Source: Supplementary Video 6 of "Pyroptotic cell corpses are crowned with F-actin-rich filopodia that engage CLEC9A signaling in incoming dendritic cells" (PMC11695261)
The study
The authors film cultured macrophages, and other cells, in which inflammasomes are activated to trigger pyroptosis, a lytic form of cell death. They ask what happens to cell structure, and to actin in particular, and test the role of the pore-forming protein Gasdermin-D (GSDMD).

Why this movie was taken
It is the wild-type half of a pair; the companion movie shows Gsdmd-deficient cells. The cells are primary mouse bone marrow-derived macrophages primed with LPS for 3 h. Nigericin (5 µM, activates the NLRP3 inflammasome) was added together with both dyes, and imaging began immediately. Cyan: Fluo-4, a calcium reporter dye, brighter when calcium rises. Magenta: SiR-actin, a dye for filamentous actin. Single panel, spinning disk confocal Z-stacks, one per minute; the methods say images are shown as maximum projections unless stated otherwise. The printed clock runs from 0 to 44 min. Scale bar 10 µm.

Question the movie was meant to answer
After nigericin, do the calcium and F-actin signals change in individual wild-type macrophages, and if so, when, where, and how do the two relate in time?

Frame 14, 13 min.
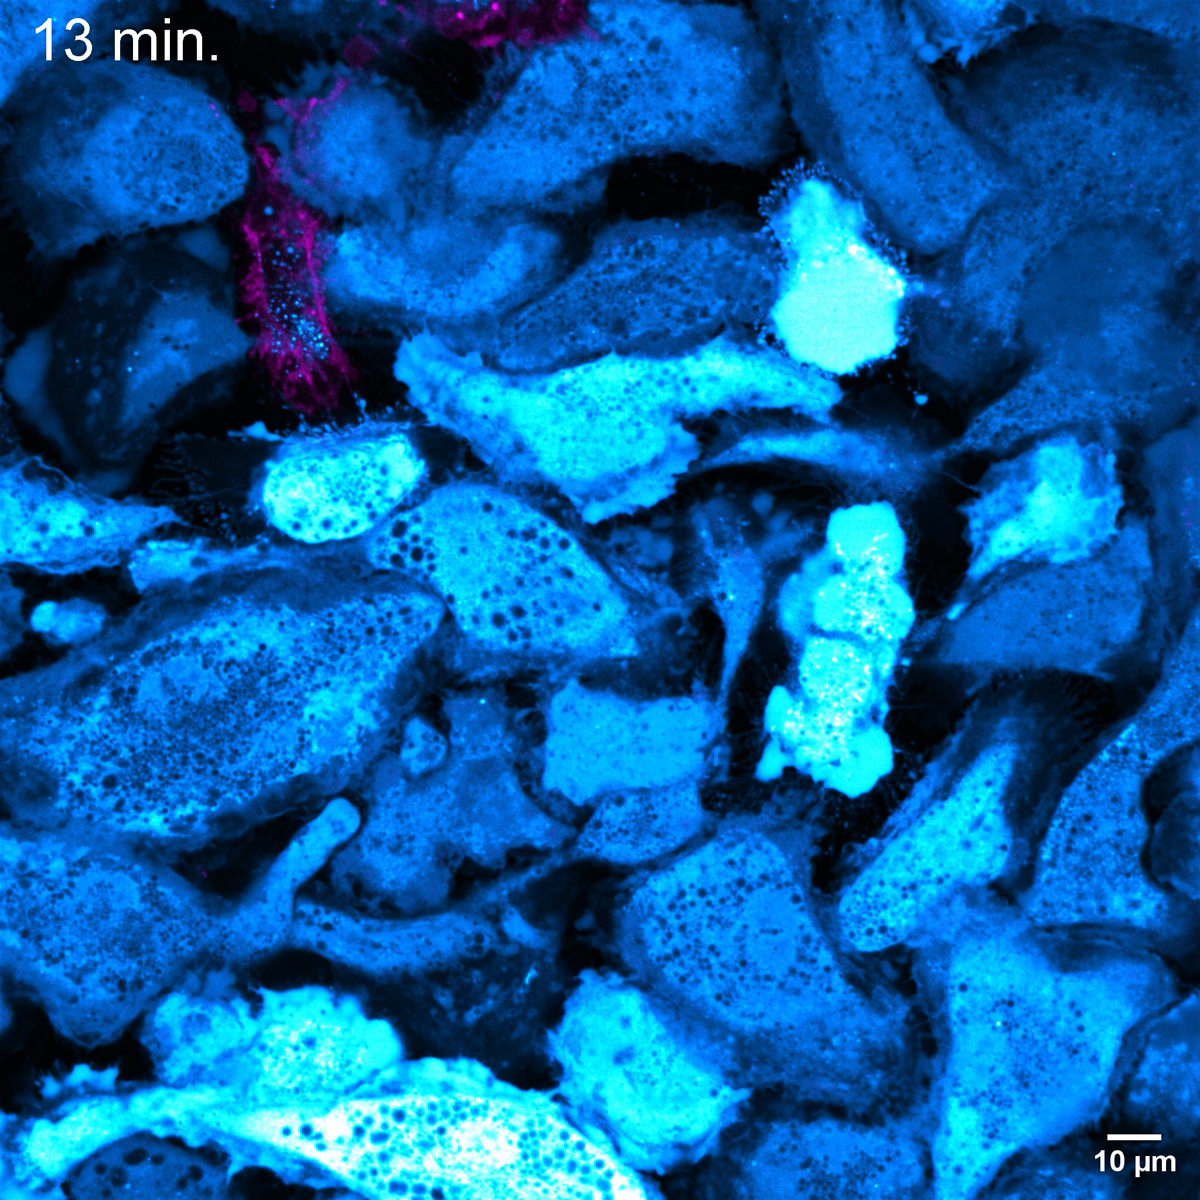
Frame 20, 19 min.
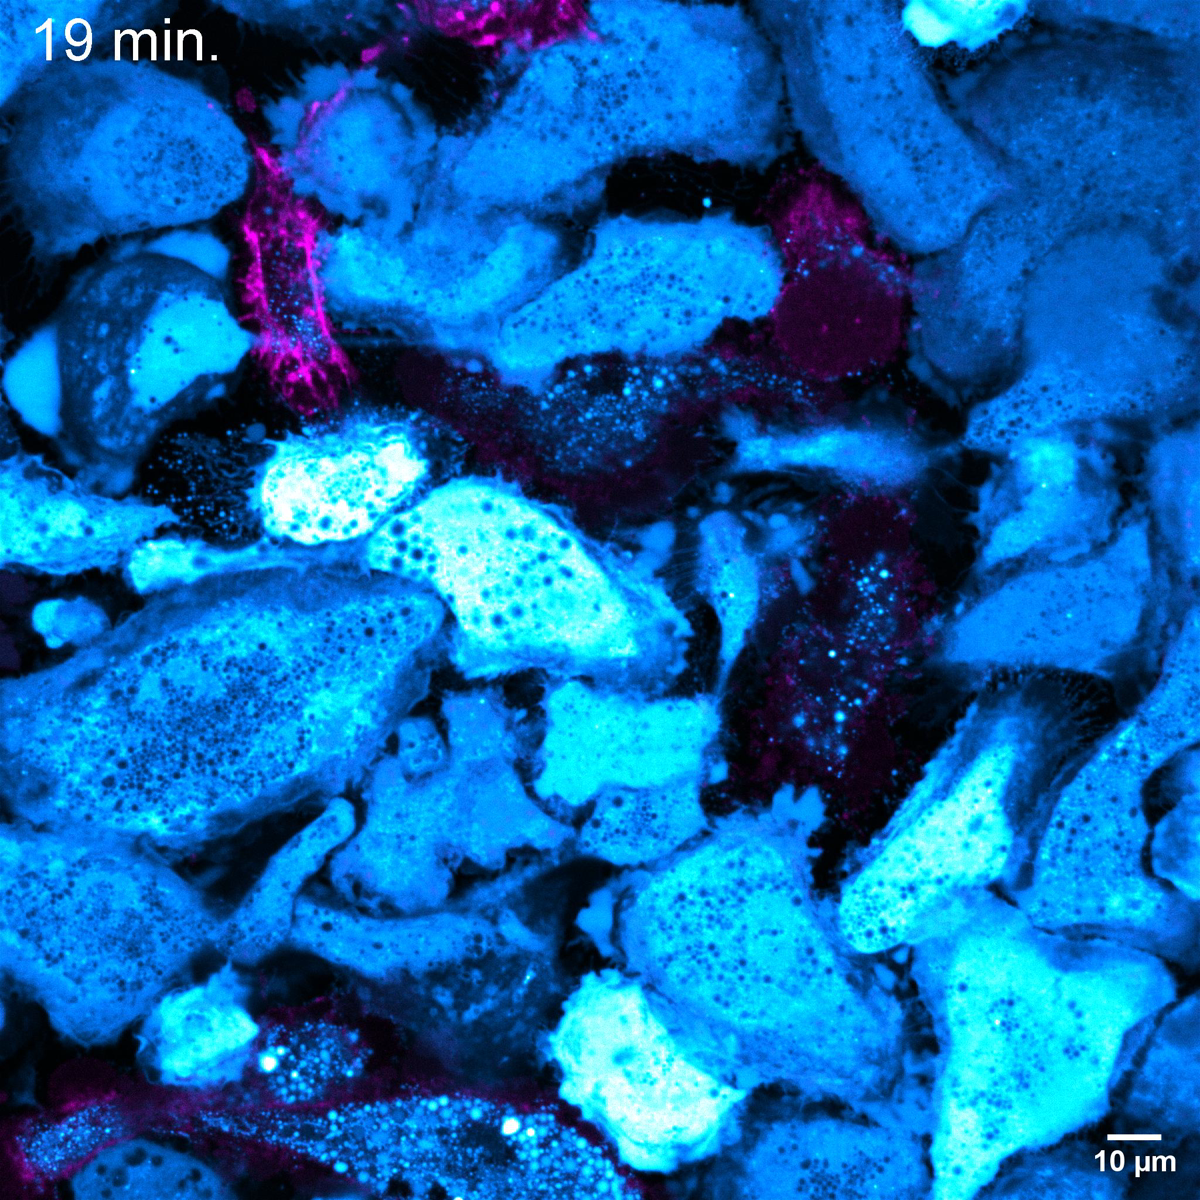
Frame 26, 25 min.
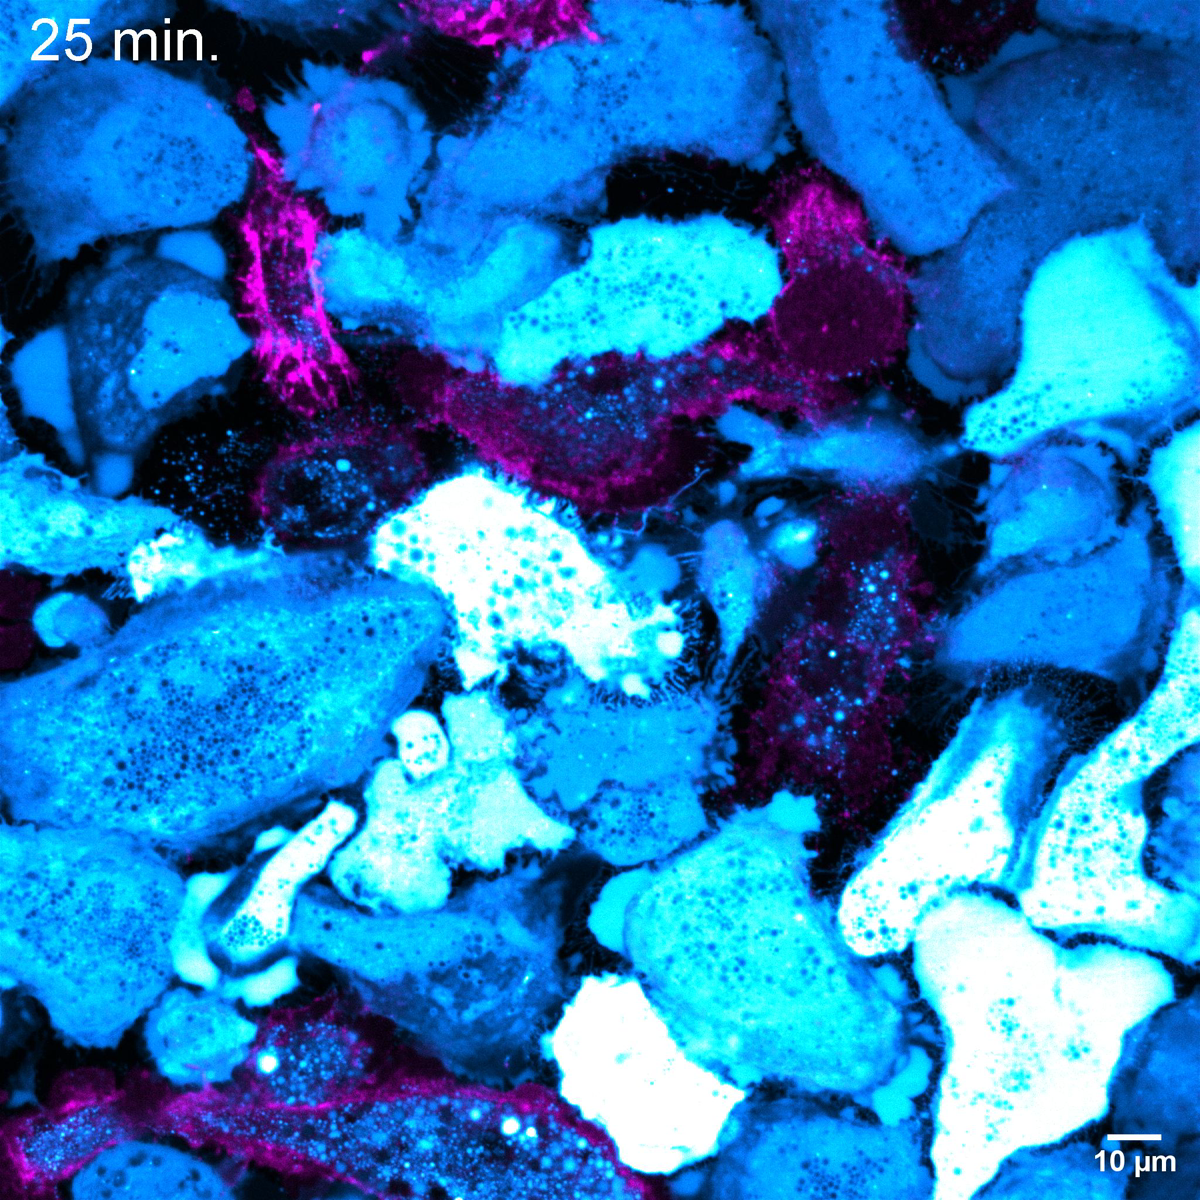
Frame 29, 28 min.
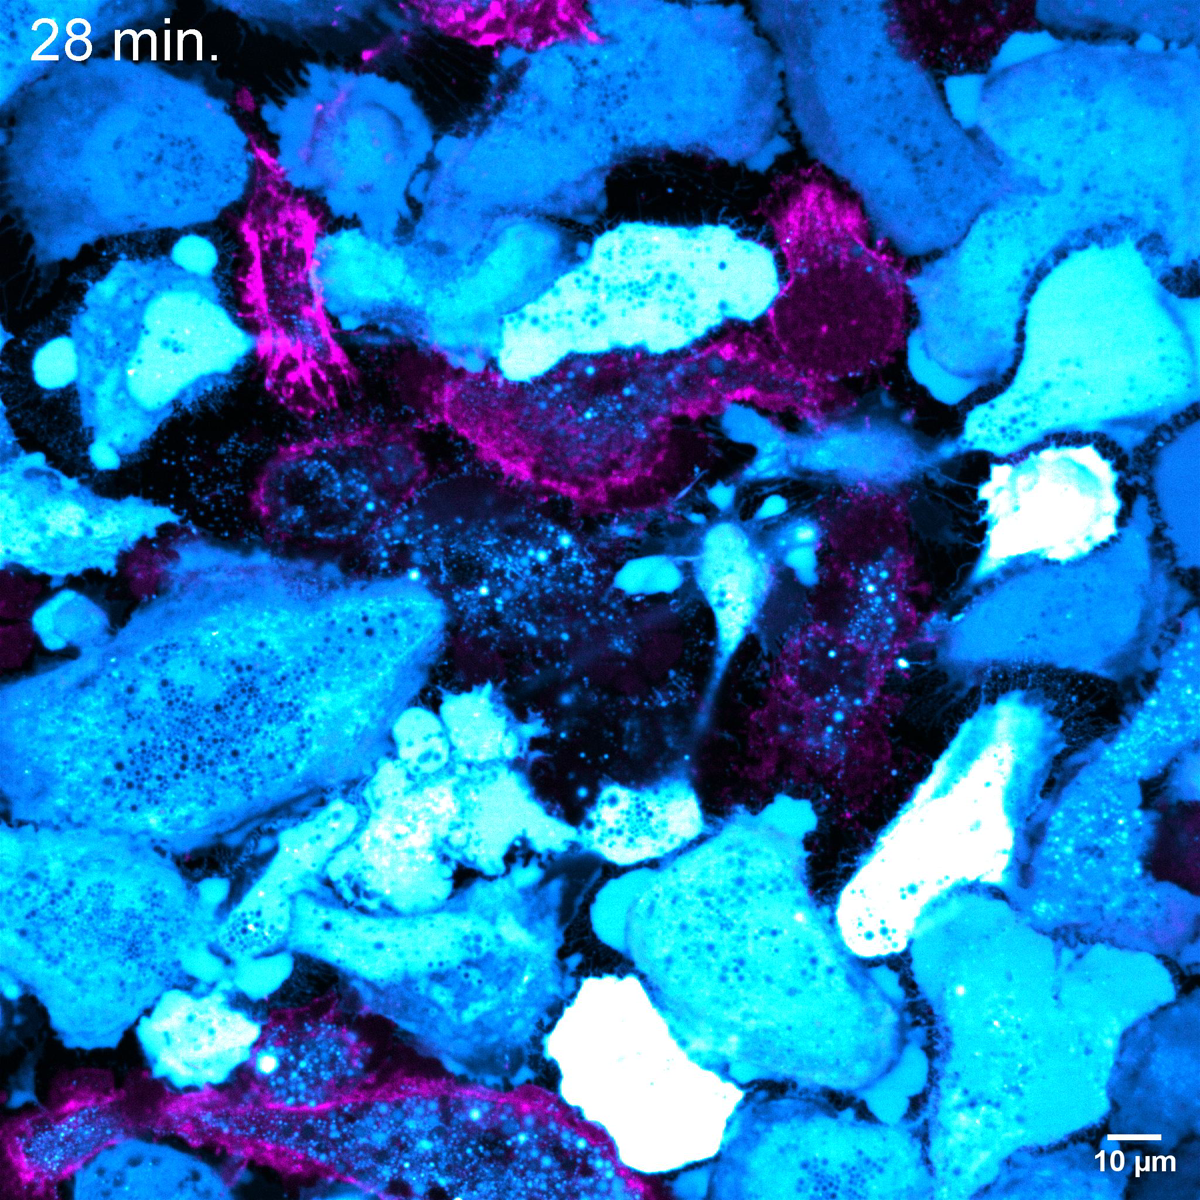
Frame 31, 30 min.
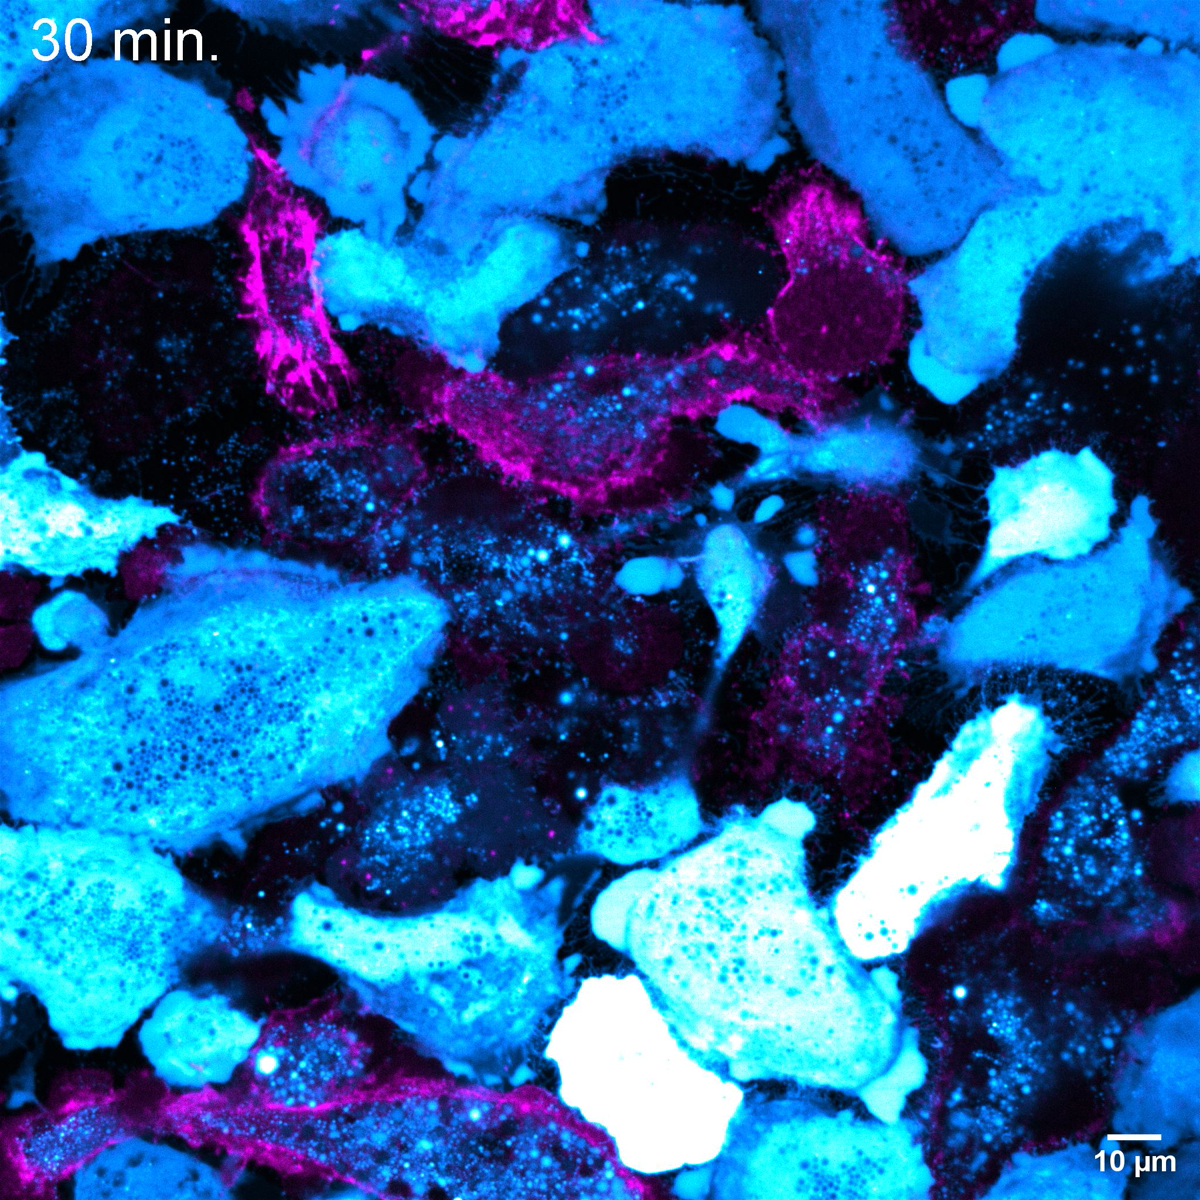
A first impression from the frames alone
Calcium-high macrophages sprout a dense fringe of fine spikes just before losing dye. Seen: spikes about 2-4 µm long appear within about a minute around cells at high Fluo-4, in space that was dark before, while the body has not clearly pulled back. Diffuse dye loss follows after one to a few minutes. Established: filopodia need actin polymerization, and retraction fibres appear when an edge withdraws. Inference: a dying cell is probably still building filopodia-like protrusions after calcium entry and before gross leakage. That would be an active step rather than passive collapse, and could leave ligand-bearing F-actin on the corpse. Fibres that only become visible because the dye brightens, or membrane tubes without actin, remain possible.

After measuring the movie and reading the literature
Some dying macrophages sprout spikes before emptying
In 8 of 18 dying macrophages checked, a fringe of thin spikes or beads clearly brightened into view one to four minutes before the cell emptied; the source paper already reports spikes growing before rupture as its main result.

Two tests the reader's inference needs are missing from this movie. It cannot show F-actin in the spikes as they appear, because SiR-actin rises only after leakage, and no more in the fringe than in the body. The Gsdmd-deficient movie does not give a clean negative either: many of its cells have frilled edges and my detector fired more often there.

What is seen is narrower than the title. Of 18 leaking regions, a new fringe one to four minutes before dye loss is clear in 8, weak or unclear in 7 and absent in 3 (by eye). Four of the 8 are the reader's own examples. In 13 of 29 region groups the commonest time is one to three minutes before loss; in the other 16 it is earlier. Timing is still not random: 25% of 1,563 features fall in that window against 8.5% after shuffling.

The lower vacuolated cell is the best example. Its displayed body falls from 502 to 473 while the ring outside doubles from 41 to 84, and 96 of 103 edge rays brighten. In that minute the edge withdrew by more than half a micrometre on only 11 of the 96, though on 25 since three minutes before. Other cells are mixed. The polygonal cell withdrew on its lower side. The compact cell's fringe is beaded. The small cell's thin fibres were present ten minutes earlier and mainly brightened. The clipped display leaves room for brightening at the peak.

Growth itself is seen in Video 3, where a membrane marker shows one smooth-edged macrophage sprouting spikes that lengthen before it lyses, and LifeAct marks spikes before GFP loss in one cell of Video 1. The paper's experiments supply the rest: MYO10 tips, EGTA block and GSDMD need. Its SEM shows fibres at 10 min with little lysis, but primed cells have some too. I therefore put filopodium assembly at about 70% as the main cause in the cells with a clear fringe; cause and actin content are inferred for these particular spikes.

Nothing central is new. The paper says calcium uptake preceded filopodial assembly and cites this movie; Fig. 1a shows the sequence. What remains is how much of the fringe is growth and how much is filling of older fibres.

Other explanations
1. Older fibres made visible by brighter dye: about 15% as the main cause, a certain contributor in 1 of the 4 named cells and likely in a second. For: same paths 10 min earlier; lower-cell band texture correlates 0.57 across the jump (0.74 the frame before, shifted -0.07); primed, unstimulated macrophages already carry projections in Fig. 1c and in SEM. Against: in the lower cell the band goes 37 to 79 while the displayed body falls, and ring texture is higher at f37 with body 262 than at f30 with body 362 (16.5 against 13.3). Clipping could still hide a rise at f35-36; Video 3 shows true growth in 1 cell.

2. Retraction fibres: about 5% as the main cause overall; locally plausible. For: withdrawal >0.5 µm over the last step in 11 of 33, 2 of 42, 11 of 96 and 10 of 41 gaining rays (compact, polygonal, lower, small). Against: most rays show none. Outward edge shifts may be brightening rather than motion. The authors assign retraction fibres to Gsdmd-deficient apoptotic cells, yet counted them with filopodia.

3. Passive filling or swelling of thin tubes, or blebs: about 8%; most plausible for the beaded compact cell. The paper's SEM at 45 min shows beaded fibres.

4. Neighbour dimming, focus or display: about 2%. The lower cell's neighbour dimmed at f34-35, one minute earlier and on one side. Drift is negligible; focus was not independently measurable in a projection.

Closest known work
PMC11695261 (source paper, opened) is the nearest: same movie, same order of calcium, spikes and rupture, same idea that F-actin left on the corpse engages CLEC9A. Left over: only the cell-by-cell Fluo-4 view, including older fibres that brighten and cells without a clear fringe.
PMC6294780 (opened, keyword passages): pyroptotic macrophages bleb at rupture; my search for 'filopod' returned no passage.
PMC8293990 (abstract opening only): swelling and blebbing in pyroptotic astrocytes; a lead for passive swelling.
PMC7773185 (abstract only): calcium-dependent pyroptosis after Tir clustering; no such spikes in the text seen.

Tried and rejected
Event detector on Video 7: 9,020 events against 3,087 in wild type, 2,248 at frame 43 (apparent image jump). This went the wrong way for a GSDMD effect; the detector picks up vacuole walls and frilled edges, so I draw no conclusion.
By eye Video 7 has many frilled edges and one cell with beaded projections from frame 5, long before its flare at frame 45.
Automatic masks merged touching cells, and the small-cell seed hit a neighbour; that trace is dropped and replaced by rays from the right centre.
Line A_E missed its cell.
The first version's 85% and 'supported' were too high given 8 of 18 clear cells and no actin test in this movie.

